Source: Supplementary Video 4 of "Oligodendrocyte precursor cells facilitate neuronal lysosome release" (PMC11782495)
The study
The authors examine contacts between processes of oligodendrocyte precursor cells (OPCs) and neuronal cell bodies in mouse brain and in culture, and test whether these contacts bear on lysosome exocytosis in neurons.

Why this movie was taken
It is one of three matched conditions (neurons alone; neurons with OPC contact; co-cultured neurons without contact). This one is neurons cultured alone. Primary mouse cortical neurons express the chemogenetic receptor hM3D(Gq)-mCherry (white), used with CNO to raise activity; when CNO was added relative to this clip is not stated. Alexa647 anti-LAMP1 antibody (magenta) in the medium binds the luminal part of LAMP1, which is exposed when a lysosome fuses with the cell surface. Green is the OPC dye channel; no OPCs were added here. The bright white spots are in the neuron channel and are not identified by the paper. Single panel, 3D view of a confocal stack in a box with a grid. The printed clock runs from 0:00:00 to 0:31:49 over 60 frames (about 32 s apart if evenly spaced). Scale bar 3 µm.

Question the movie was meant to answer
Does anti-LAMP1 signal appear on a neuron cultured without OPCs, and if so when, where and how much?

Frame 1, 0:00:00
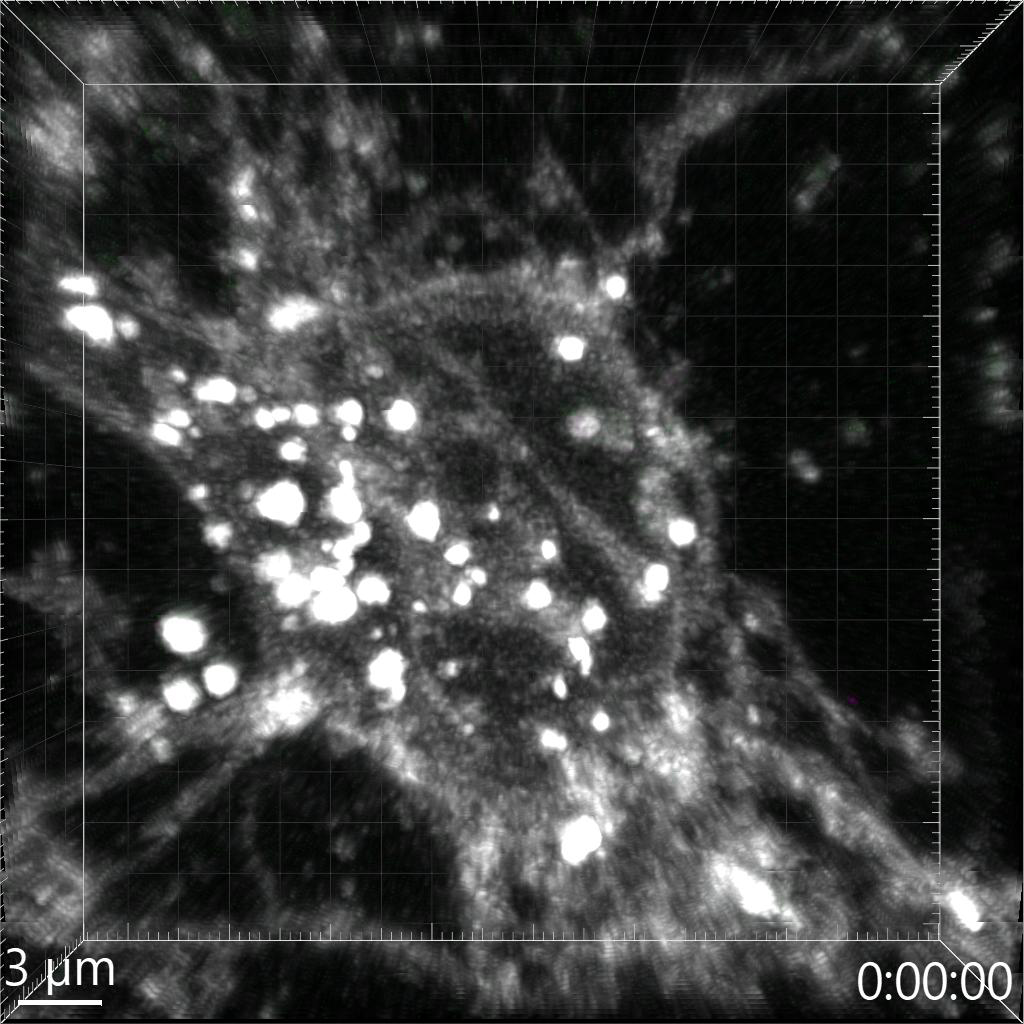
The system is a living cortical neuron, cultured without OPCs, whose cell body fills most of the field and sends processes outward. hM3D(Gq)-mCherry outlines the soma edge and neurites, as expected for a membrane receptor, and surrounds dimmer interior regions, the larger of which probably include the nucleus. Once CNO binds it, this receptor signals through Gq and phospholipase C to raise calcium and excitability. In many cells, calcium drives lysosomes near the plasma membrane to fuse with it, releasing their contents and exposing the luminal part of LAMP1. Antibody in the medium can then bind it, so new anti-LAMP1 spots would report lysosome exocytosis, while lysosomes that stay inside go unlabelled.

At time zero the neuron shows essentially no surface LAMP1: only a minute, faint speck lies beside a distal process, too little to call a fusion event. Many compact mCherry bodies, up to more than 1 µm across, crowd one side of the soma. They may be endolysosomes holding internalised receptor, since mCherry resists acid and proteolysis, but receptor aggregates are equally possible, and they are not evidence of exocytosis. The few weak OPC-channel specks are background or autofluorescence, as no OPCs are present. The test is whether this neuron, without OPC contact, acquires anti-LAMP1 over the next half hour.

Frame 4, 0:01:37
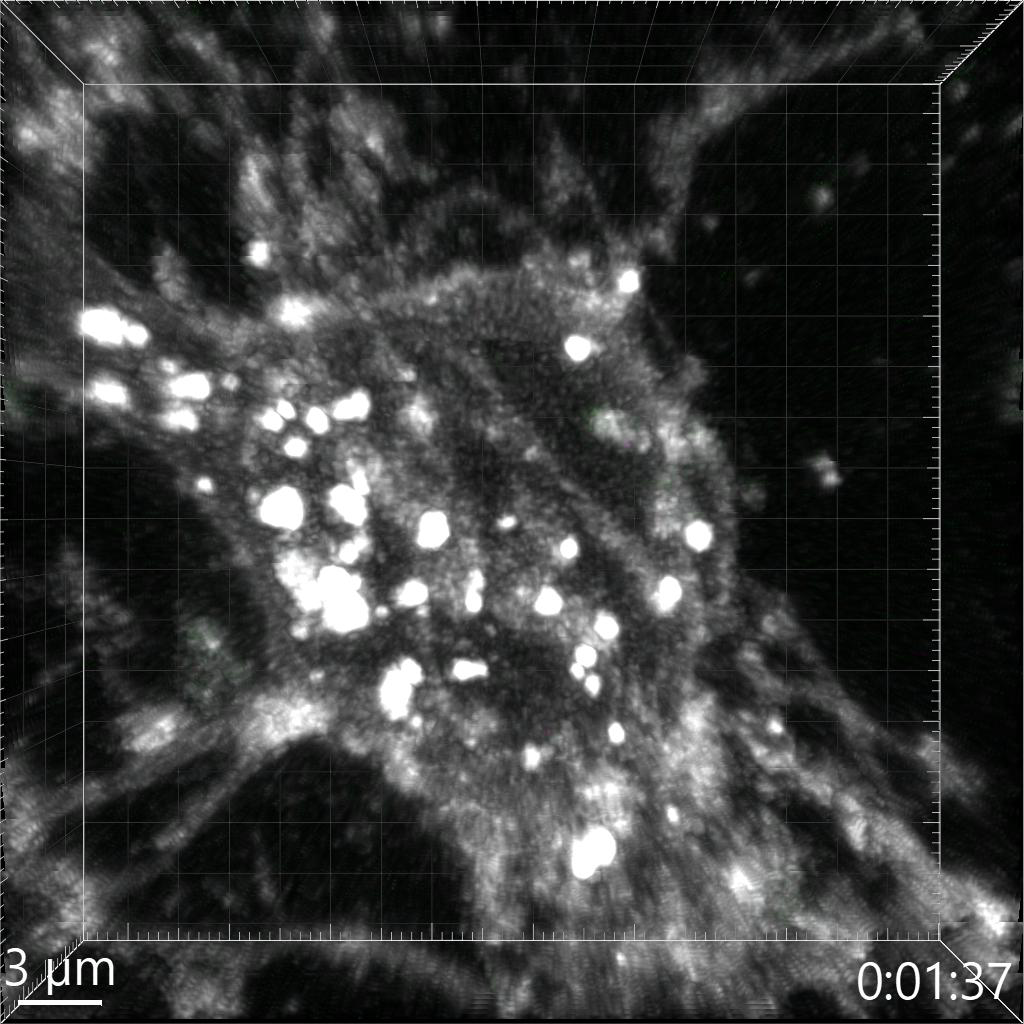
The neuron still shows no sustained LAMP1 exposure after the first minute and a half. The faint anti-LAMP1 speck beside the distal process is gone and no lasting spot replaces it on the soma or neurites, so that speck was probably noise or loose antibody. Any fusion so far has left no detectable labelled patch, although antibody binding could lag behind it.

The mCherry bodies are not static. Most of the large ones keep their places in the cluster, while several smaller ones shift by up to about a micrometre and regroup with neighbours. Such movement would suit endolysosomes carried on microtubules or jostled in crowded cytoplasm, but it does not identify them. Three bodies just outside the soma edge fade steadily, and one inside the soma dims late, while another near the dim interior brightens. Gain in one place with loss in another suggests movement or focal drift through the imaged volume, and without anti-LAMP1 the fading is no evidence of fusion.

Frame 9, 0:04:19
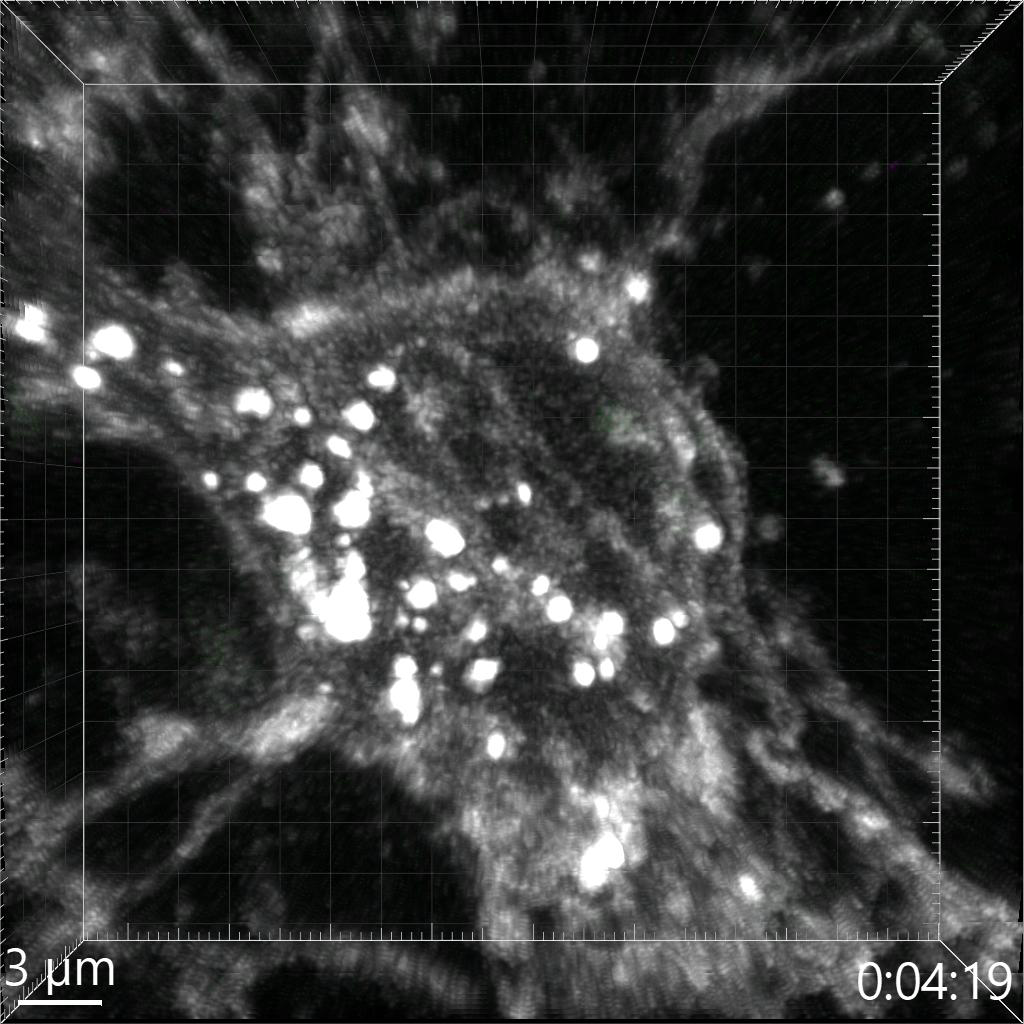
The neuron is redistributing its mCherry bodies while still accumulating no surface LAMP1. Anti-LAMP1 appears only as isolated specks lasting a single frame, each in a different place and mostly off the cell. One falls over the soma, but it too is gone by the next frame. Antibody bound to LAMP1 at a fusion site would be expected to last longer, so noise or loose antibody explains the specks better.

In the thick process leaving the crowded side of the soma, the outermost bodies shift about 1–2 µm further from the cell body while landmarks on the opposite side barely move, so field drift cannot explain it. Near the process base, neighbours line up and then separate, and their identities become uncertain. The large soma clusters stay put, while one body near the far edge shifts nearly a micrometre early, then stops. This uneven movement suits stop-and-go organelle transport, probably along microtubules, and supports vesicular carriers over static aggregates. Relocation alone has not led to detectable exocytosis.

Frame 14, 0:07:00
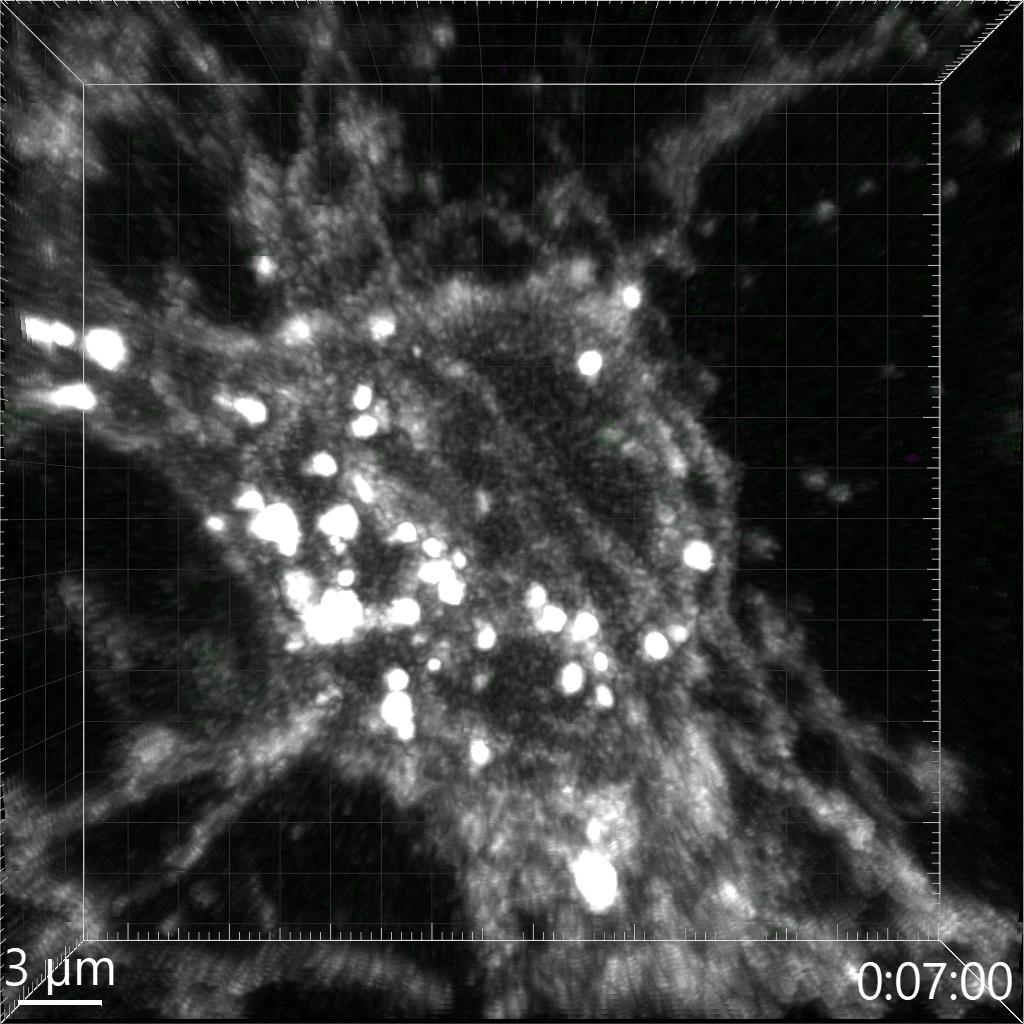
The neuron keeps sorting and regrouping its mCherry bodies inside the soma, and seven minutes in it still has no lasting surface LAMP1. One faint anti-LAMP1 speck falls beside small bodies in the soma at about 6:28 but is gone by 7:00, and the other specks lie off the cell, so none meets the test for a fusion site.

The whole field drifts by roughly half a micrometre, so only relative movements count. Two bodies on the crowded side pair up within half a minute and stay together, and a paired body in the broad basal region compacts into one. These could be endolysosomes docking or fusing with each other, though overlap in depth looks the same. Another group loosens into several smaller bodies in the last half minute. One body near the soma centre fades progressively while others brighten along the opposite margin; without anti-LAMP1, transport or focus explains this better than exocytosis. The bodies in the thick process have largely paused.

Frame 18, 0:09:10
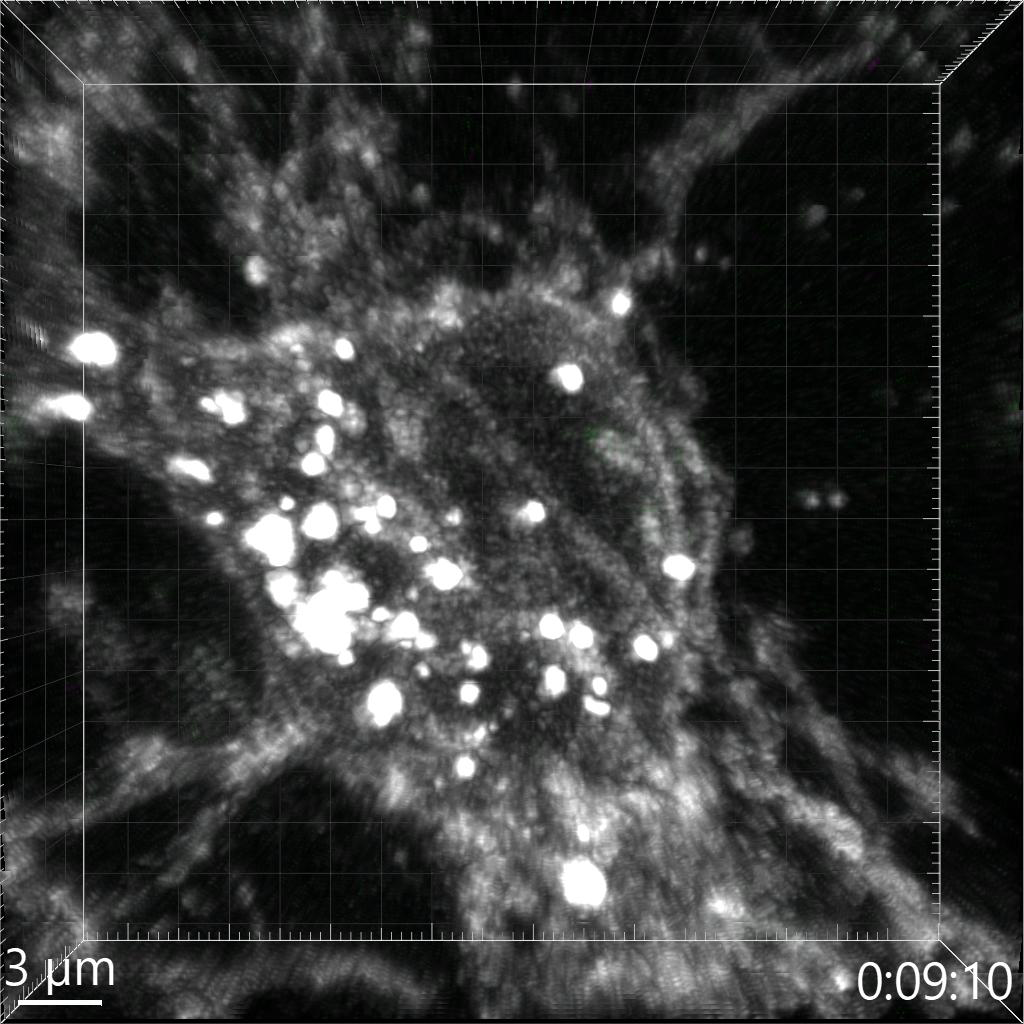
The neuron keeps moving and clustering its mCherry bodies internally, with no lasting surface LAMP1 after nine minutes. One sharper anti-LAMP1 speck lies over the dim soma interior at 7:32, but it is gone by 8:05, so it again fails the test for a fusion site.

The clearest new arrival is a bright body near the soma centre at 8:05, which shifts about another micrometre by 8:37 and then nearly stops. One of a row of three bodies about 3 µm away stretches at 7:32 and is missing at 8:05. It may be the same carrier making a single fast run of about 0.09 µm/s, within the range for interrupted motor transport, though entry from another depth is possible. Meanwhile the biggest cluster gains a lobe, and a stacked group below it gradually rounds into one body. Docking or fusion between endolysosomes would explain this, as would overlap in depth. One outer body in the thick process disappears at the volume edge, where slow field drift could have carried it out of view.

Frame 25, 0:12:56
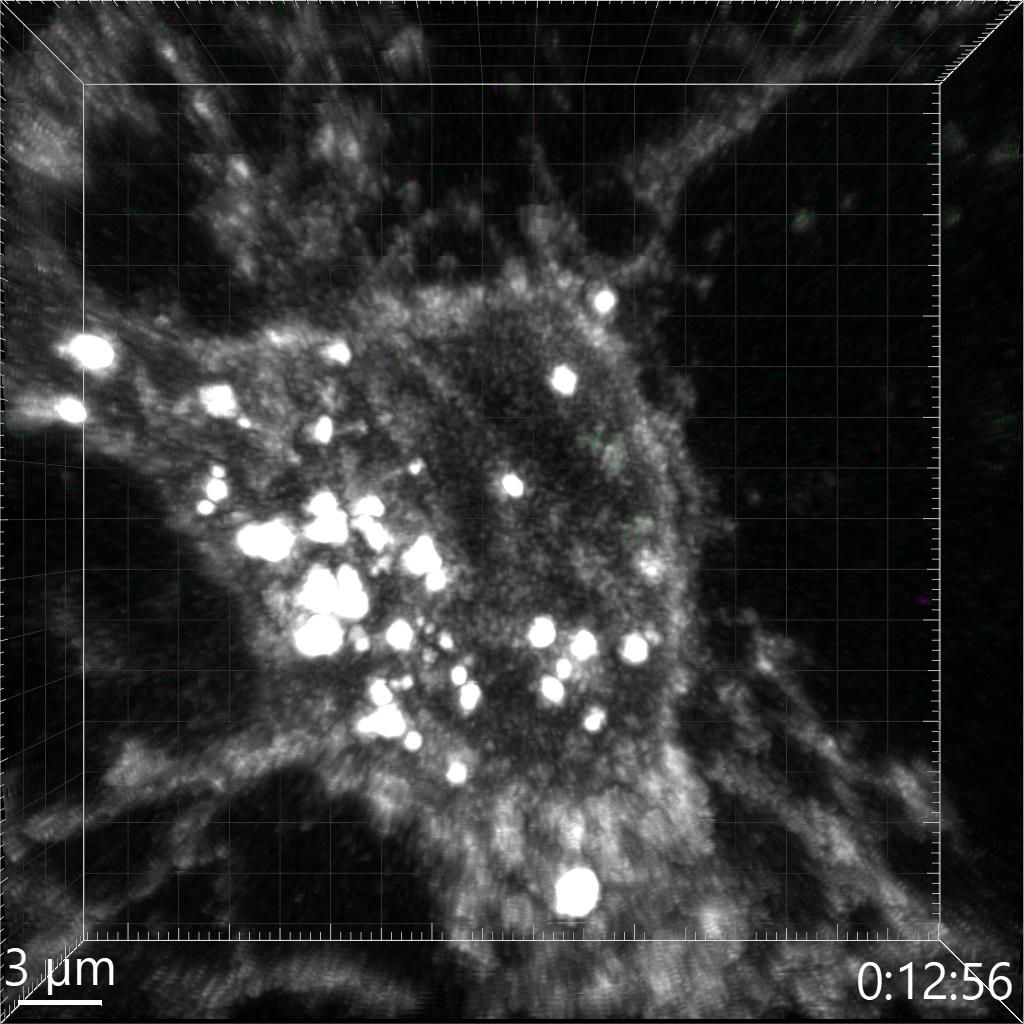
After nearly thirteen minutes, the neuron still has no lasting surface LAMP1. The only anti-LAMP1 specks, at 10:47 and 12:56, lie off the cell. The mCherry bodies are now loosening rather than combining: the largest cluster opens into distinct lobes from about 12:24. The body below it stretches at 11:51 and is several separate bodies by 12:56, so its earlier rounding was probably temporary docking or overlap in depth rather than complete fusion. Fission is possible too, but the frames cannot separate it from neighbours sliding apart.

The body near the soma centre has not stayed put: it moves about a micrometre toward the basal region by 10:14, reverses by 10:47, then creeps the same way. Such reversals suit a carrier switching between kinesin and dynein on microtubules, though neither motor is labelled. A body at the soma margin opposite the cluster dims between 11:51 and 12:56; with no anti-LAMP1 there, movement out of focus explains this better than exocytosis.

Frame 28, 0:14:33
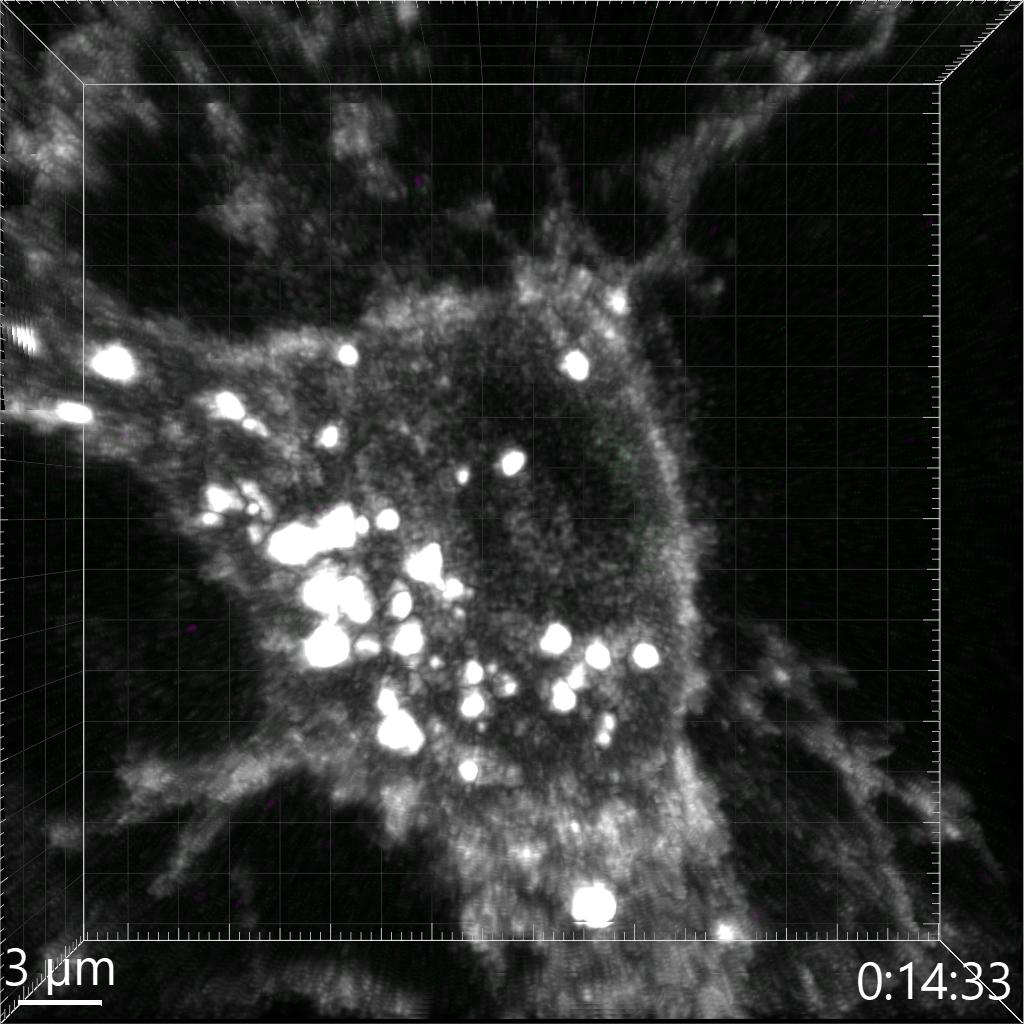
The neuron keeps its mCherry bodies in motion, and there is still no lasting surface LAMP1 at 14:33. The few faint anti-LAMP1 specks lie off the soma and do not persist. The imaged depth is shifting, however: since 12:56 the dim interior, probably the nucleus, has darkened by about a quarter and the distal neurites by about a third, while the far soma rim has not. Losses and appearances in this interval are therefore weak evidence for events in the cell.

The central body continues in the direction it took after its earlier reversal, moving roughly another micrometre away from the basal region. A smaller body appears to run about a micrometre toward it by 13:28, then stops. Runs with pauses favour motor-driven carriers over static aggregates.

Contacts also form and break within the same cluster. Two large bodies meet by 13:28, while a body beside the largest cluster stretches at 13:28 and is two separate bodies by 14:01, which keep moving apart. Docking and fission of endolysosomes would explain this, as would neighbours sliding past each other at different depths.

A body reappears at the volume edge in the thick process as the field drifts back, supporting drift as the cause of the earlier loss there.

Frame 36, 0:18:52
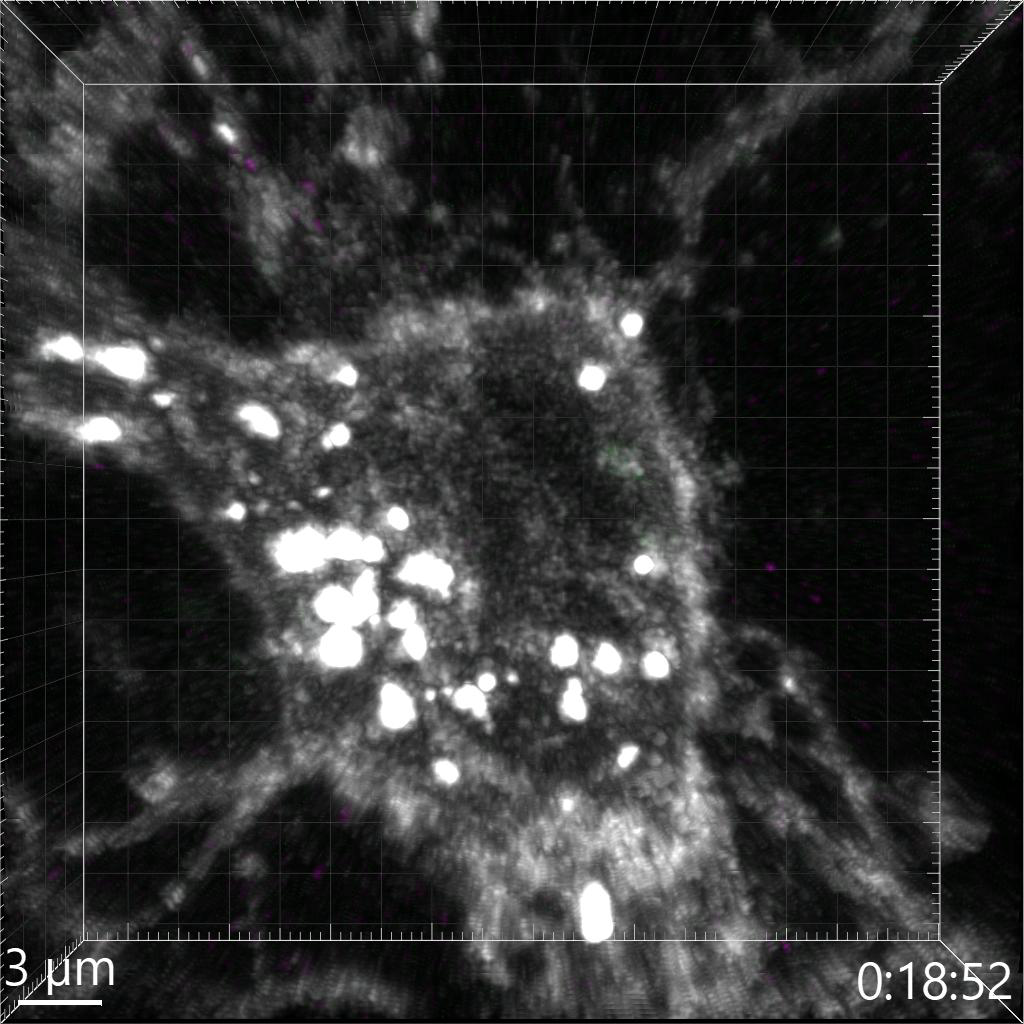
The neuron is still moving and regrouping its mCherry bodies, with no lasting surface LAMP1 on its soma at nearly nineteen minutes. Outside the soma, anti-LAMP1 begins to rise: faint specks recur on bare ground below the basal flank from 16:42, and more lie along a beaded distal neurite by 18:52. The imaged depth is moving back over this time, and the neurite's mCherry bodies, visible there before it faded, return with it. The same fibres were brighter still during the first ten minutes without anti-LAMP1, so depth alone does not explain the new signal.

The small body beside the central one lies close by at 15:05, and the two look like one by 16:10, suggesting docking or overlap. The central body stretches at 17:15 and is gone by 17:47, when a body appears about 5 µm away toward the opposite soma margin, reaching it about a micrometre further on by 18:19. A fast run near 0.16 µm/s could link them, but so could one leaving the volume as another enters. Without anti-LAMP1 there, the loss is no evidence of exocytosis.

In the thick process, some bodies shift about a micrometre toward the soma while a large neighbour moves little, which suits two-way transport. A lobed basal body compacts by 16:42 and stays compact, consistent with docking or fusion.

